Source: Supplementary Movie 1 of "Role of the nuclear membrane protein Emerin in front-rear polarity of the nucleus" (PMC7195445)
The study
The authors ask whether the front-rear polarity of a migrating cell is passed on to its nucleus. They map proteins in human hTERT RPE-1 cells on fibronectin-coated lines 10 µm wide, where cells elongate and migrate in one dimension. One protein is emerin (EMD), an integral nuclear envelope (NE) protein.

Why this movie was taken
Most maps combine many fixed cells; this one follows a living RPE-1 cell stably expressing EMD-EGFP, with no drug or knock-down. Top: transmitted light (labelled DIC). Second: EMD-GFP (green). Third, "NE Analysis": the EMD signal in grey, with the nuclear edge outlined in yellow (front, the 45-degree interval in the direction of motion), red (back, the opposite interval) and blue (the rest); the green arrow probably marks direction of motion. The outline may be missing in some frames. Bottom: normalized EMD intensity along the nuclear edge, measured 2 µm inwards, against position (Rear, Front). Widefield 40x imaging, one time point every 10 min; printed clock 00:00 to 03:10 h. Scale bar 10 µm.

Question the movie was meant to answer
How is emerin distributed around the nuclear edge of a living, migrating cell, and does this change over time?

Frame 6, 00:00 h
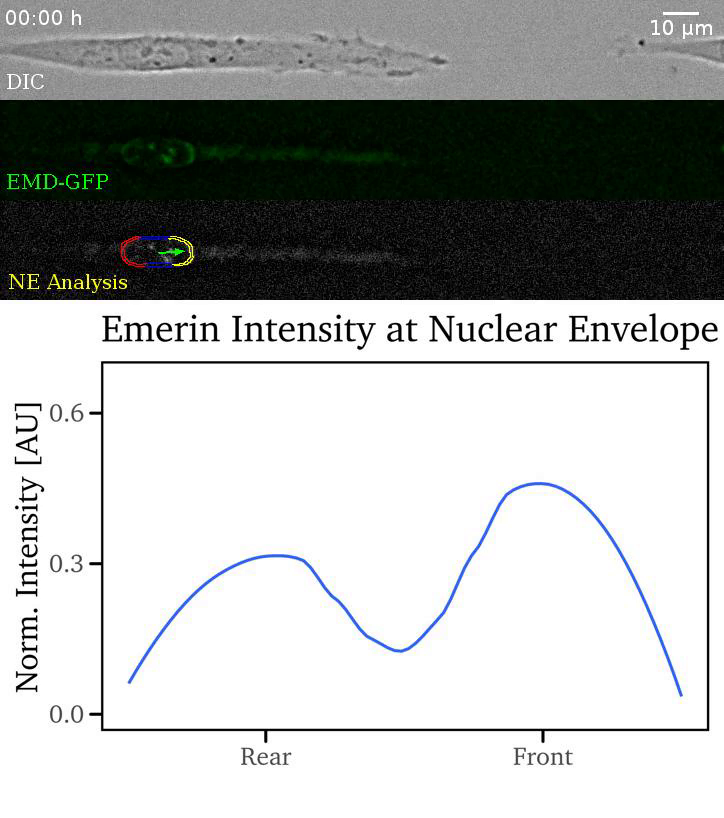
This RPE-1 cell is confined to a narrow fibronectin line, so its migration reduces to two directions, with actin protrusion and new adhesions at the front and contraction and release at the rear. The nucleus is coupled to that machinery through LINC complexes, which span the envelope and connect the cytoskeleton to the lamina. Emerin is a tail-anchored protein known to insert into the ER, reach the inner nuclear membrane and be retained there largely by lamin A; a pool in the outer membrane and ER has also been described (PMC7140434). The experiment asks whether this mobile protein is distributed according to the cell's direction.

The cell is already polarized: a long, ragged-edged protrusion extends ahead of an elongated nucleus about 20 µm long, with a tapering tail behind. EMD-EGFP marks the nuclear rim and some internal spots, probably envelope folds, a long band ahead of the nucleus that is probably ER, and a much smaller patch behind it. Emerin is richer at both poles than along the flanks, and the front rim is about 1.8 times as bright as the rear. I read this from the rim itself, because the printed profile does not stay in step with the images. One time point cannot establish a stable bias: nuclear shape could explain the high poles, and out-of-focus ER light could raise the front in widefield.

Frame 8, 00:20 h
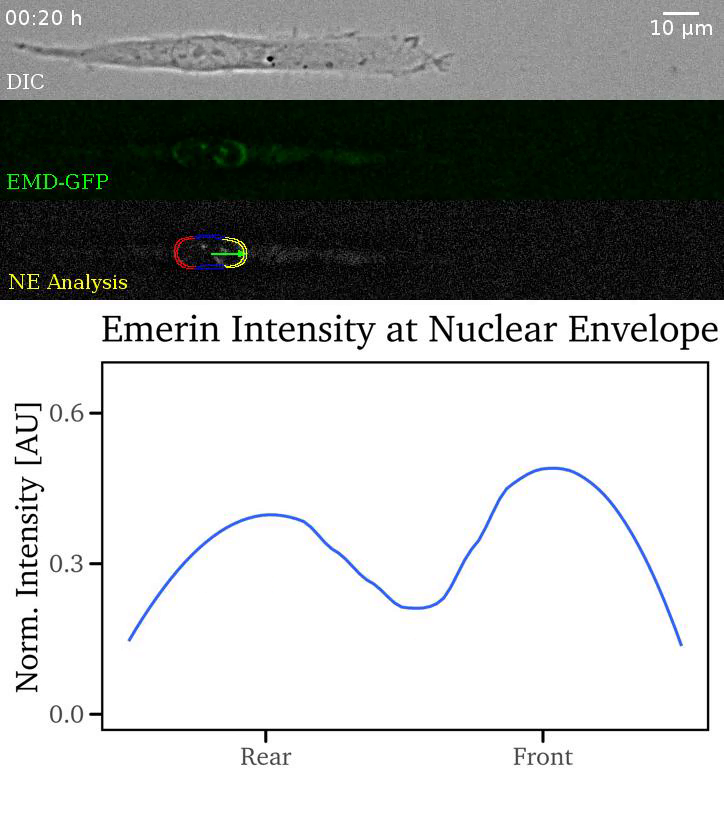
The cell is moving its nucleus forward faster than it extends its front. The nucleus advances about 15 µm in 20 min at a steady pace, while the leading tip gains only about 2 µm and its ragged edge becomes forked. The thin tail end comes into view, consistent with rear retraction. Actomyosin contraction pushing from behind, or forward pulling through LINC complexes, could drive this; the movie cannot separate them. The nucleus keeps its length, and its emerin-bright folds keep their arrangement, so it appears to translate without obvious rotation.

Emerin remains clearly richer at the front pole, whose rim goes from about 1.8 to roughly 2.1 and then 2.5 times the rear. The front rim brightens slightly and the rear hardly changes, so the front bias persists during transport and, if anything, strengthens. The probable ER band ahead brightens and then dims while the front rim does not follow it down, which slightly weakens the stray-light explanation.

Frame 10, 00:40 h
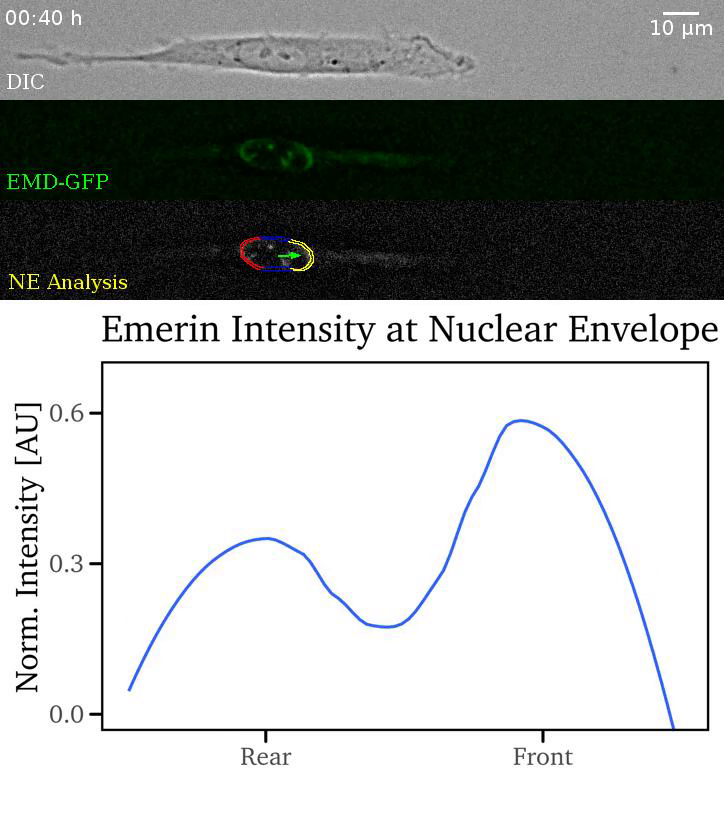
The cell body keeps advancing while a thin tail stays behind. The nucleus moves about 18 µm in 20 min, slightly slower in the second half, but the leading tip gains only about 6 µm, nearly all in the first half, then forms a thicker, ragged fold, probably ruffling. Nucleus and front thus move closer. The tail looks shorter midway but then reaches its old end again, drawn out to roughly twice its length; either its thinnest part was too faint to see, or it withdrew and was extended again.

Emerin temporarily loses its front bias. As the nucleus makes its fastest step so far, about 10 µm by 00:30, the front rim dims by roughly 30% and the rear brightens by about two-thirds, so the poles become equal. By 00:40 the front is brighter again, but only about 1.3 times the rear, which has brightened further. Fast nuclear movement, a slight tilt or a focus change could each contribute. The probable ER band pulls away from the front rim at 00:30 and approaches again at 00:40, so reduced stray light, or reduced ER supply, could explain the front's dip but not the rear's rise. The profile printed at 00:40 has the shape of the 00:00 rim, so it cannot be read against this nucleus.

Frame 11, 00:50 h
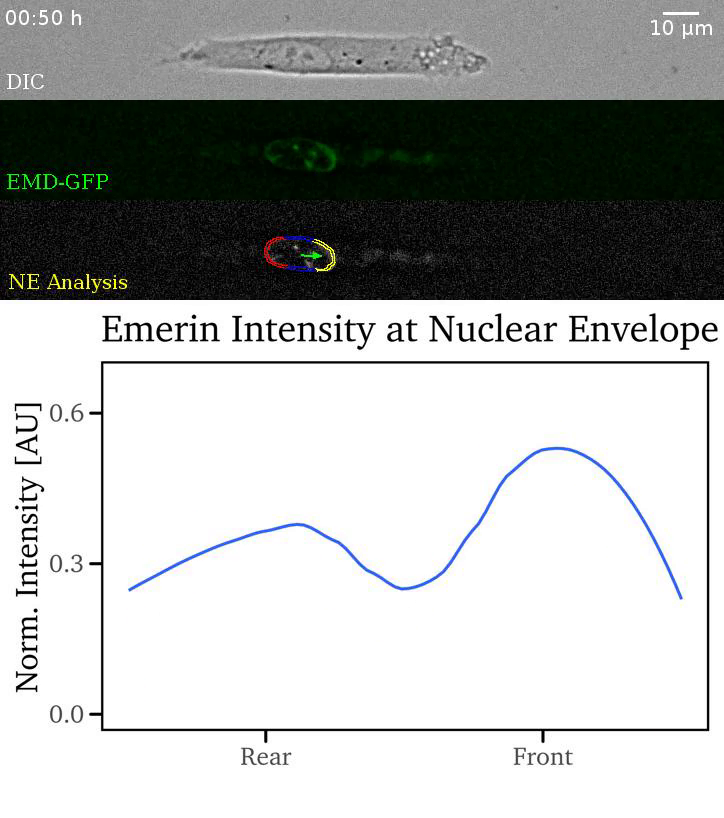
The cell has now released most of its tail. The long thread behind it is replaced by a short, crumpled stub and fine fibre about 40 µm further forward, while the body is broad almost to its rear end. Because the rear has changed shape, this is probably real detachment and actomyosin recoil rather than poor visibility. At the same time the front turns from a ruffled fold into a knobbly edge filled with small, phase-bright round bodies. Most lie inside the outline, so they are more likely macropinosomes formed as ruffles close than blebs, though pressure-driven bulges cannot be excluded at this sampling. The tip gains about 4 µm and the nucleus about 7 µm.

Emerin becomes strongly front-biased again: the rear rim loses about a third of its signal while the front rises slightly, so the front is about twice as bright. The rear's loss as the tail detaches would fit tension-dependent enrichment there, but a slower nuclear step or refocusing could also explain it. The probable ER band breaks into patches with a dim gap beside the nucleus, yet the front rim stays bright, which weakens the stray-light explanation.

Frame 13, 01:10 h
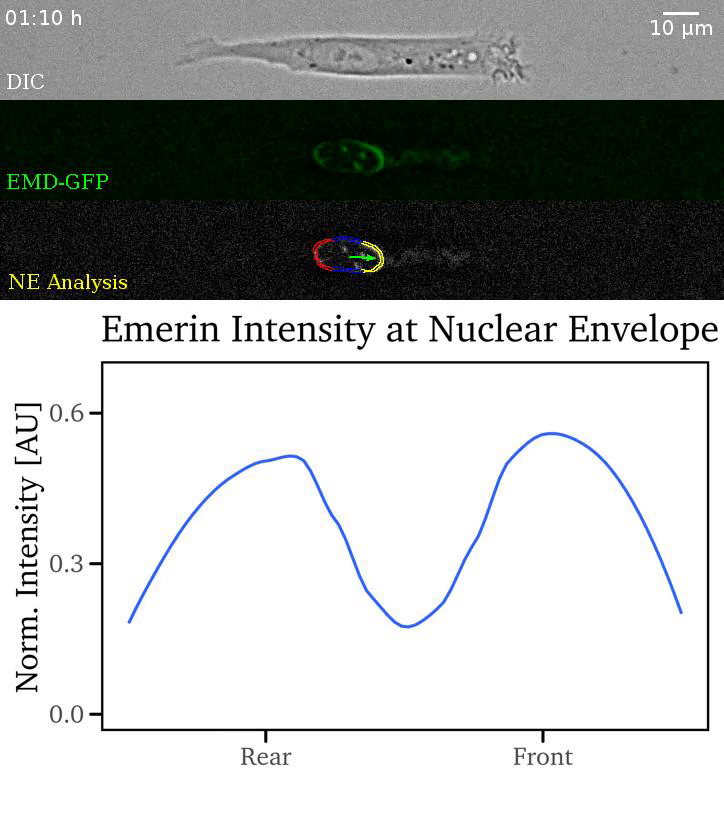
The cell has resumed advancing as a unit, with front and nucleus now keeping pace: the nucleus moves about 14 µm and the leading tip about 12 µm, both slightly faster in the second half. The knobbly front becomes a ragged, fan-like edge that then curls, as expected if actin-driven ruffling dominates. Fewer, larger round bodies now sit well behind this edge, as expected of macropinosomes moving inward; in other cells these form when ruffles close (PMC8355319). The rear is anchored again: its blunt end shifts only about 5 µm in the second half while the narrowing body draws it into a new tapering tail, so the earlier release was one step in a probably repeated adhesion-release cycle.

Emerin keeps a strong front bias, with the front rim about 2.4 times the rear at 01:00 and about twice at 01:10. It forms a bright cap that extends from the pole onto one forward flank, which a simple front-rear comparison partly misses. The rear brightens only a little as the new tail is drawn out, giving little support to tail tension as its cause. The probable ER band now reaches the front rim without raising it further.

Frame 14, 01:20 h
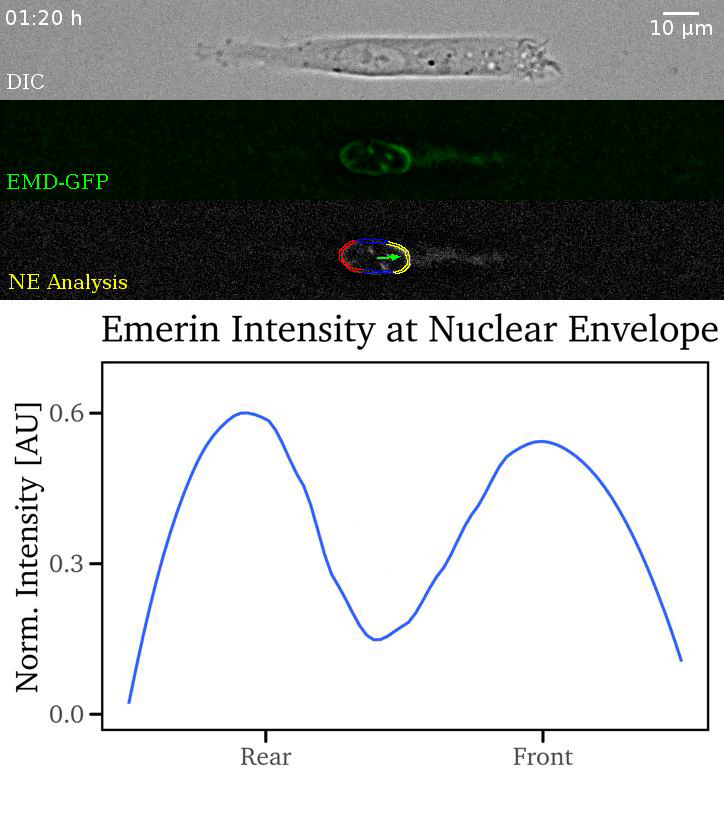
The cell moves forward almost as a unit, its front, nucleus and rear now advancing at similar rates: about 8 µm at the leading tip, 7-8 µm for the nucleus and 6 µm at the tail end. The rear is thus yielding rather than being strongly drawn out. Its frayed, beaded tip probably represents retraction fibres left as adhesions release in small steps. The leading edge remains a compact, pronged ruffle.

Emerin stays front-biased: the front rim, still capped toward one forward flank, is about 1.8 times as bright as the rear. The rear gains a little more signal but does not overtake the front. The printed profile shows a higher rear, yet it follows the weakly biased rim of 40 min earlier rather than this one, so no reversal is visible. The tail barely lengthened, so tail tension does not explain the rear's small gain. The probable ER band strengthens beside the front rim, so some stray light there remains possible, although the rim itself stays sharp.

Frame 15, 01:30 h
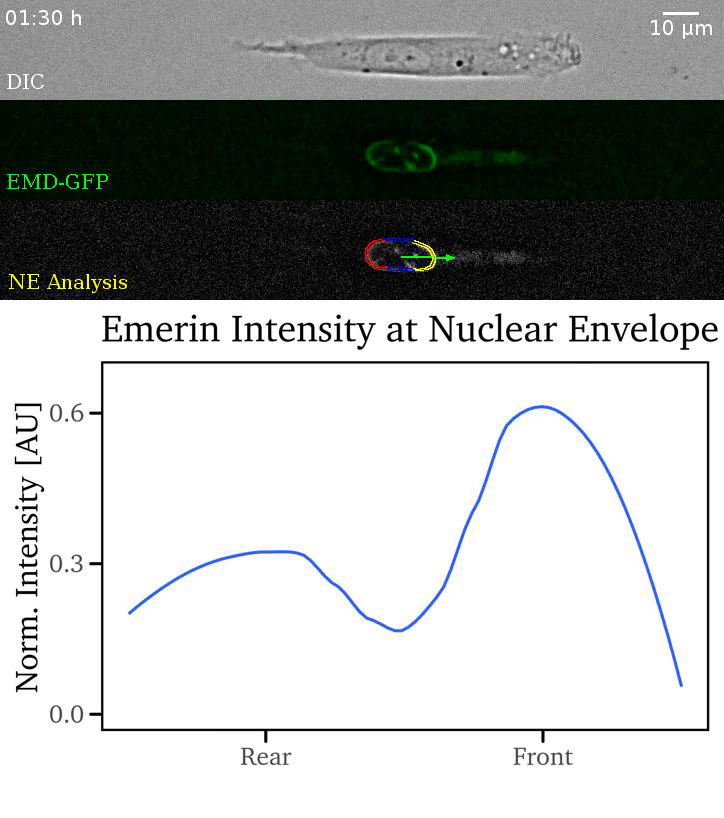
The cell pulls its rear in faster than it extends its front: the tail end advances about 10 µm, the nucleus about 7 µm and the leading tip about 6 µm, so the cell shortens slightly. The frayed tail collapses into a thin fibre, probably as adhesions release and actomyosin contracts. The pronged front becomes a broader, blunt ruffle, and the bright round bodies behind it are probably macropinosomes.

Emerin keeps its front bias, but the bias eases: the front rim is now about 1.6 times the rear, because the rear has brightened more than the front. The whole rim has become gradually brighter since 00:50, which fits a nucleus standing slightly taller as the cell shortens, or better focus, more readily than rapid emerin synthesis. The rear brightens although the tail is being released, so tension from the tail is an unlikely cause of rear emerin. Nuclear length barely changes, so elongation does not explain the shift. The probable ER band is brightest well ahead of the nucleus, making stray light an unlikely cause of the front's signal.

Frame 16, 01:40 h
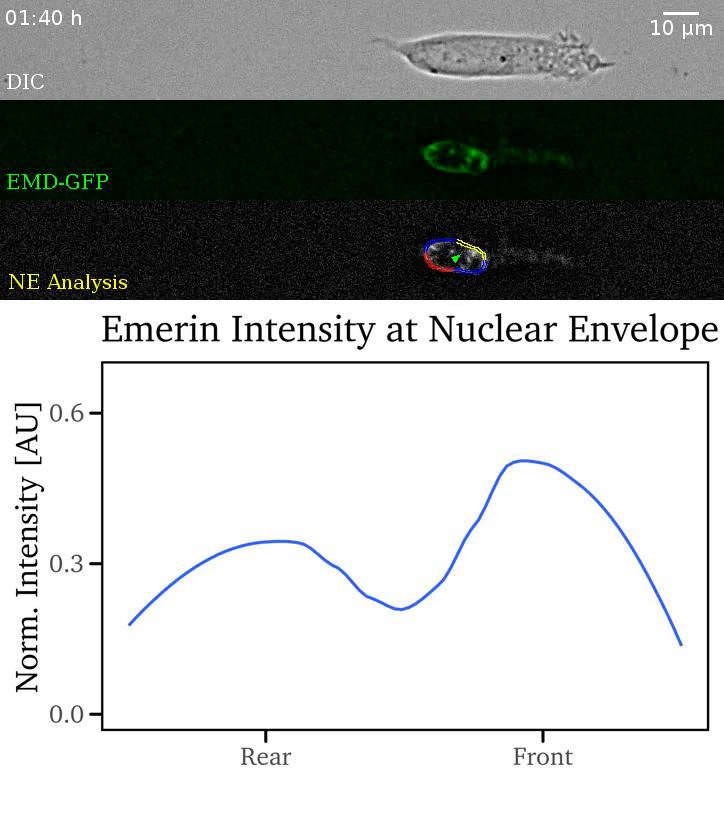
The cell releases its rear and recoils: the tail end jumps about 38 µm, the nucleus about 15 µm and the leading tip about 9 µm, shortening the cell from roughly 97 to 68 µm. Actomyosin contraction after adhesion failure probably drives this. The front becomes a knobbly cluster with a pointed projection and many small round bodies within it, as in the 00:50 release. They again look more like macropinosomes than blebs, though this recurrence leaves a link to contraction possible.

The nucleus shortens by nearly 2 µm, tilts and gathers more emerin-bright internal structures, probably envelope folds forming as elongating tension drops. Its total emerin signal rises by about a third, too fast to be explained easily by synthesis, so the compacted nucleus probably stands taller and packs more envelope into focus. Along the cell's axis the front bias disappears: the rear rim brightens by about two-thirds and the flanks roughly double, while the front pole hardly changes. The short, oblique arrow puts the marked "front" on a forward flank, so those sectors miss this. The 01:30 arrow matches the nuclear move that followed, so this one probably anticipates a near-stall, when direction is poorly defined.

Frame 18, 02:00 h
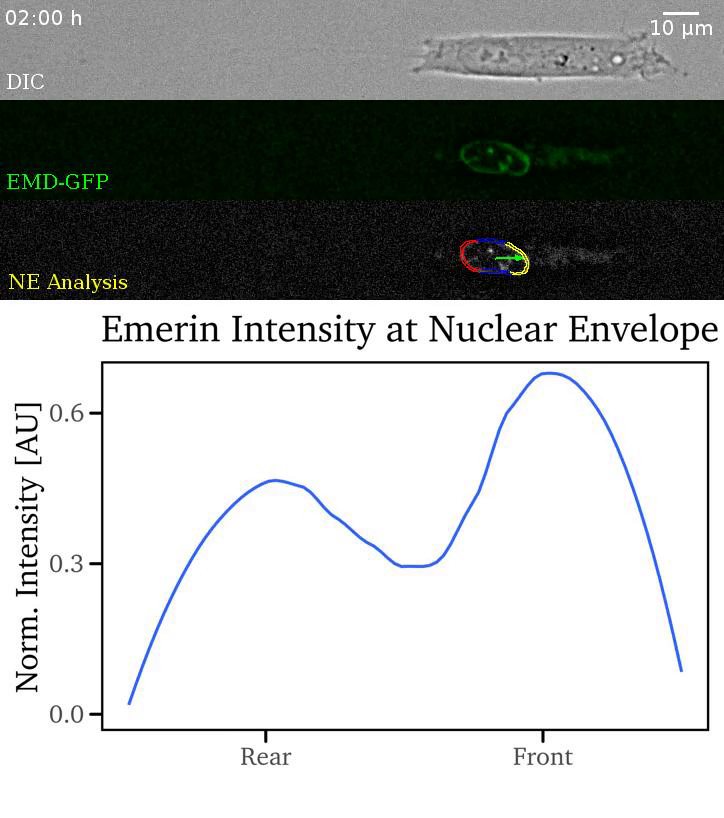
The cell pauses its nucleus, spreads in both directions, then resumes forward migration. In the first half the nucleus moves only about 1 µm, as the short 01:40 arrow suggested, while the front gains about 7 µm and the rear extends about 12 µm backward as a thick tail with a ruffled end. This may be a brief competing protrusion, or cytoplasm refilling an old retraction fibre. The rear then withdraws about 22 µm to a blunt, spiky edge, and nucleus and front each advance about 10 µm. The knobbly front becomes ragged again.

Emerin regains its front bias in steps. By 01:50 the whole rim has dimmed as the nucleus lengthens again, the rear most of all, to about half its 01:40 value, so the front is about 1.3 times the rear. By 02:00 it is about 1.6 times, with the front brightening and the rear nearly unchanged although the tail withdrew. The bias therefore begins to return while the nucleus is nearly still, so it does not need ongoing nuclear transport. Fewer internal folds appear as the nucleus re-elongates.

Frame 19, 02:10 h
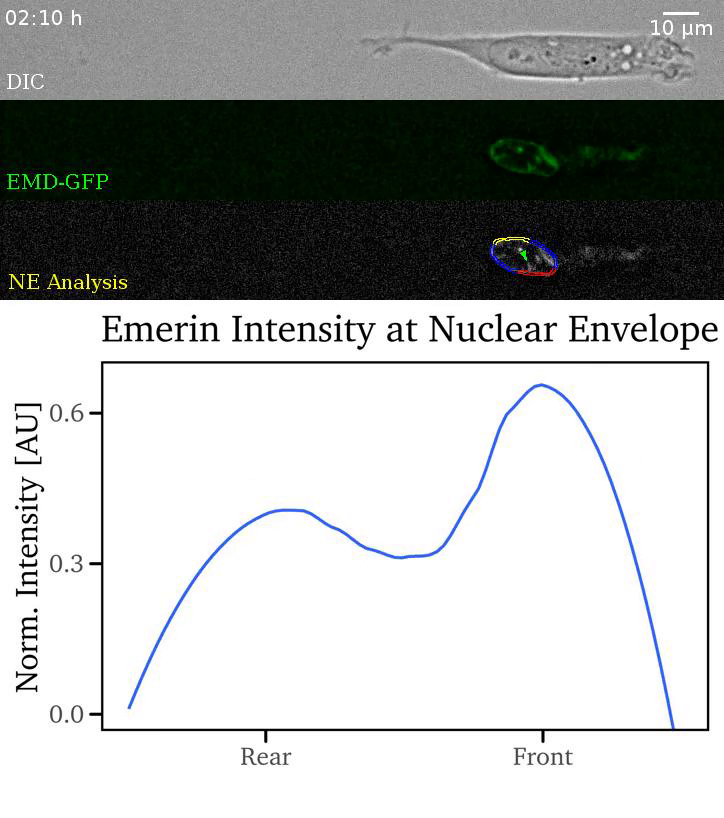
The cell stretches again: its nucleus moves forward about 8 µm and its leading tip about 4 µm, while the blunt rear is replaced by a thin tail ending about 14 µm further back. That end lies on track the cell covered before its last withdrawal, so cytoplasm has probably refilled an attached retraction fibre, though its forked tip could also be a brief rear protrusion. The front rounds into ruffled lobes, with two or three large round bodies, probably macropinosomes, close behind.

Emerin's front bias nearly disappears at the rim: the rear brightens by about a third and the two poles come within about 20% of each other. Just inside the leading end, however, bright emerin folds reappear as the nucleus tilts and narrows there, so part of the front envelope may be folded in rather than depleted. This is a second loss of bias with a tilted, folded nucleus, after 01:40. The marked "front" sector lies on the trailing flank, because the short arrow points obliquely backward. The 02:00 arrow matched this nuclear move, so the nucleus probably nearly stalls next.

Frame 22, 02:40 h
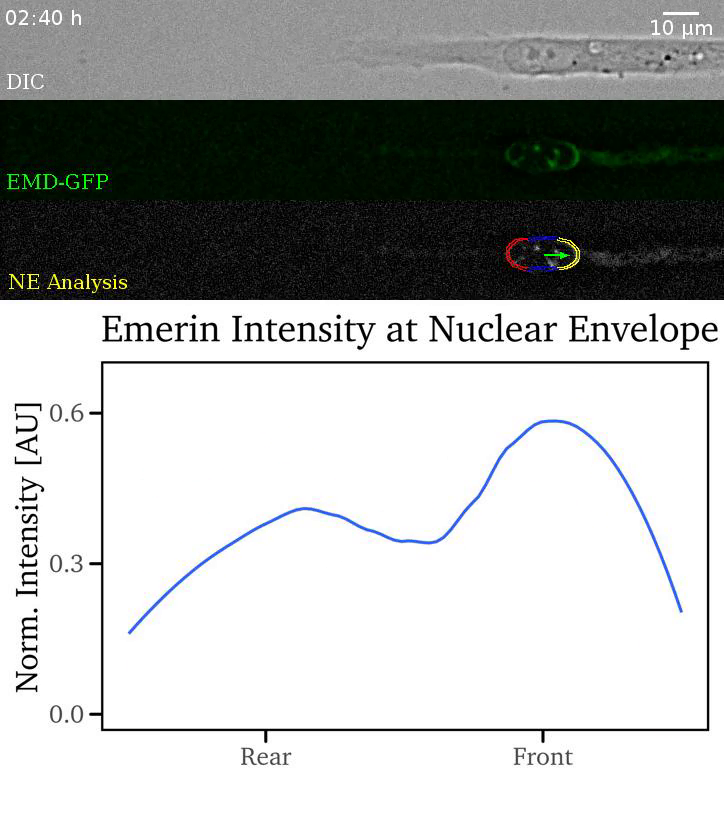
The cell stalls its nucleus while spreading at both ends, then slowly resumes forward transport. As the short 02:10 arrow suggested, the nucleus barely moves for 10 min, then advances about 1.5 and 3.5 µm while straightening along the line. The front gains about 6 µm in the first 10 min and then leaves the field. The thin tail meanwhile extends about 15 µm backward and broadens into a flat, faint sheet, favouring a competing rear protrusion over the passive refilling I preferred at 02:10. Opposing pulls on the nucleus could explain the stall.

Emerin's front bias returns during the stall and stays: the front rim is about twice the rear at 02:20, somewhat less at 02:30 and about 2.3 times at 02:40. The rear rim loses nearly half its 02:10 brightness while the leading folds open out. The weak bias printed at 02:20 and 02:30 fits the rims of 01:40 and 01:50 instead. Two-sided spreading and a stationary nucleus thus leave the bias intact. The probable ER band meets the front rim at 02:30 but is separated by a dim gap at 02:20 and 02:40, when the bias is at least as strong, so its proximity does not set the bias.

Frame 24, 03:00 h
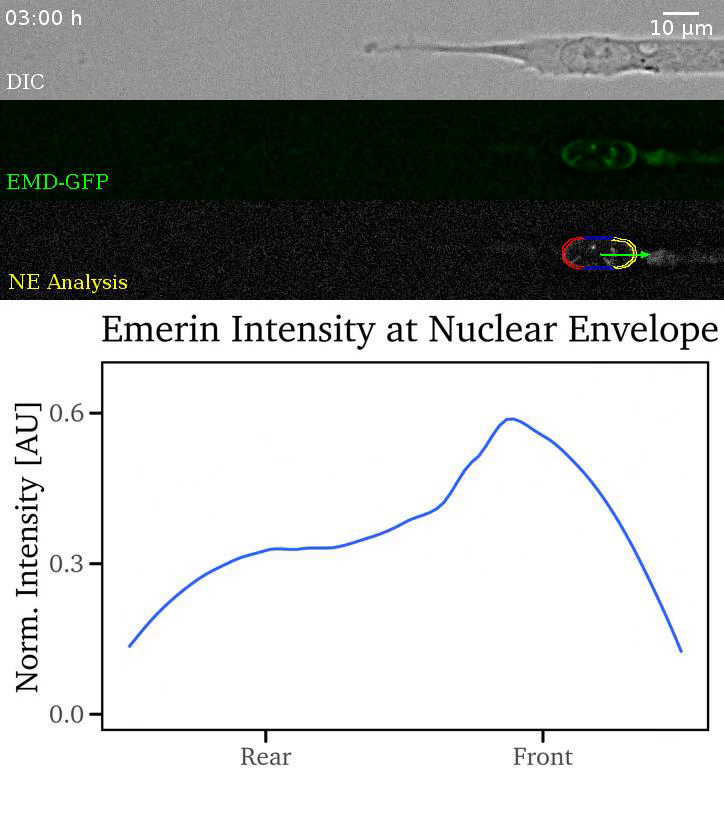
The cell ends its two-sided spreading and returns to forward transport: the nucleus moves about 7 µm and then 9 µm. In the first half the rear sheet shrinks to a lobed taper, and a faint emerin patch there, probably ER, is lost by 03:00. The rear then narrows to a thin, knobbed tail whose end stays nearly fixed, so the cell is probably withdrawing cytoplasm from a failed rear protrusion while a small adhesion still holds. The front is out of view, so pushing from behind cannot be separated from pulling ahead.

Emerin stays front-biased, but the bias weakens as the nucleus speeds up: the front rim is about twice the rear at 02:50 and about 1.4 times at 03:00. The front hardly changes, while the rear brightens by about a third. The odd 02:50 profile, with its peaks on the flanks, fits the off-axis sectors drawn at 02:10, so it reflects the out-of-step display rather than redistribution. At 03:00 a dim gap separates the bright ER-like band from the front rim, again arguing against stray light.

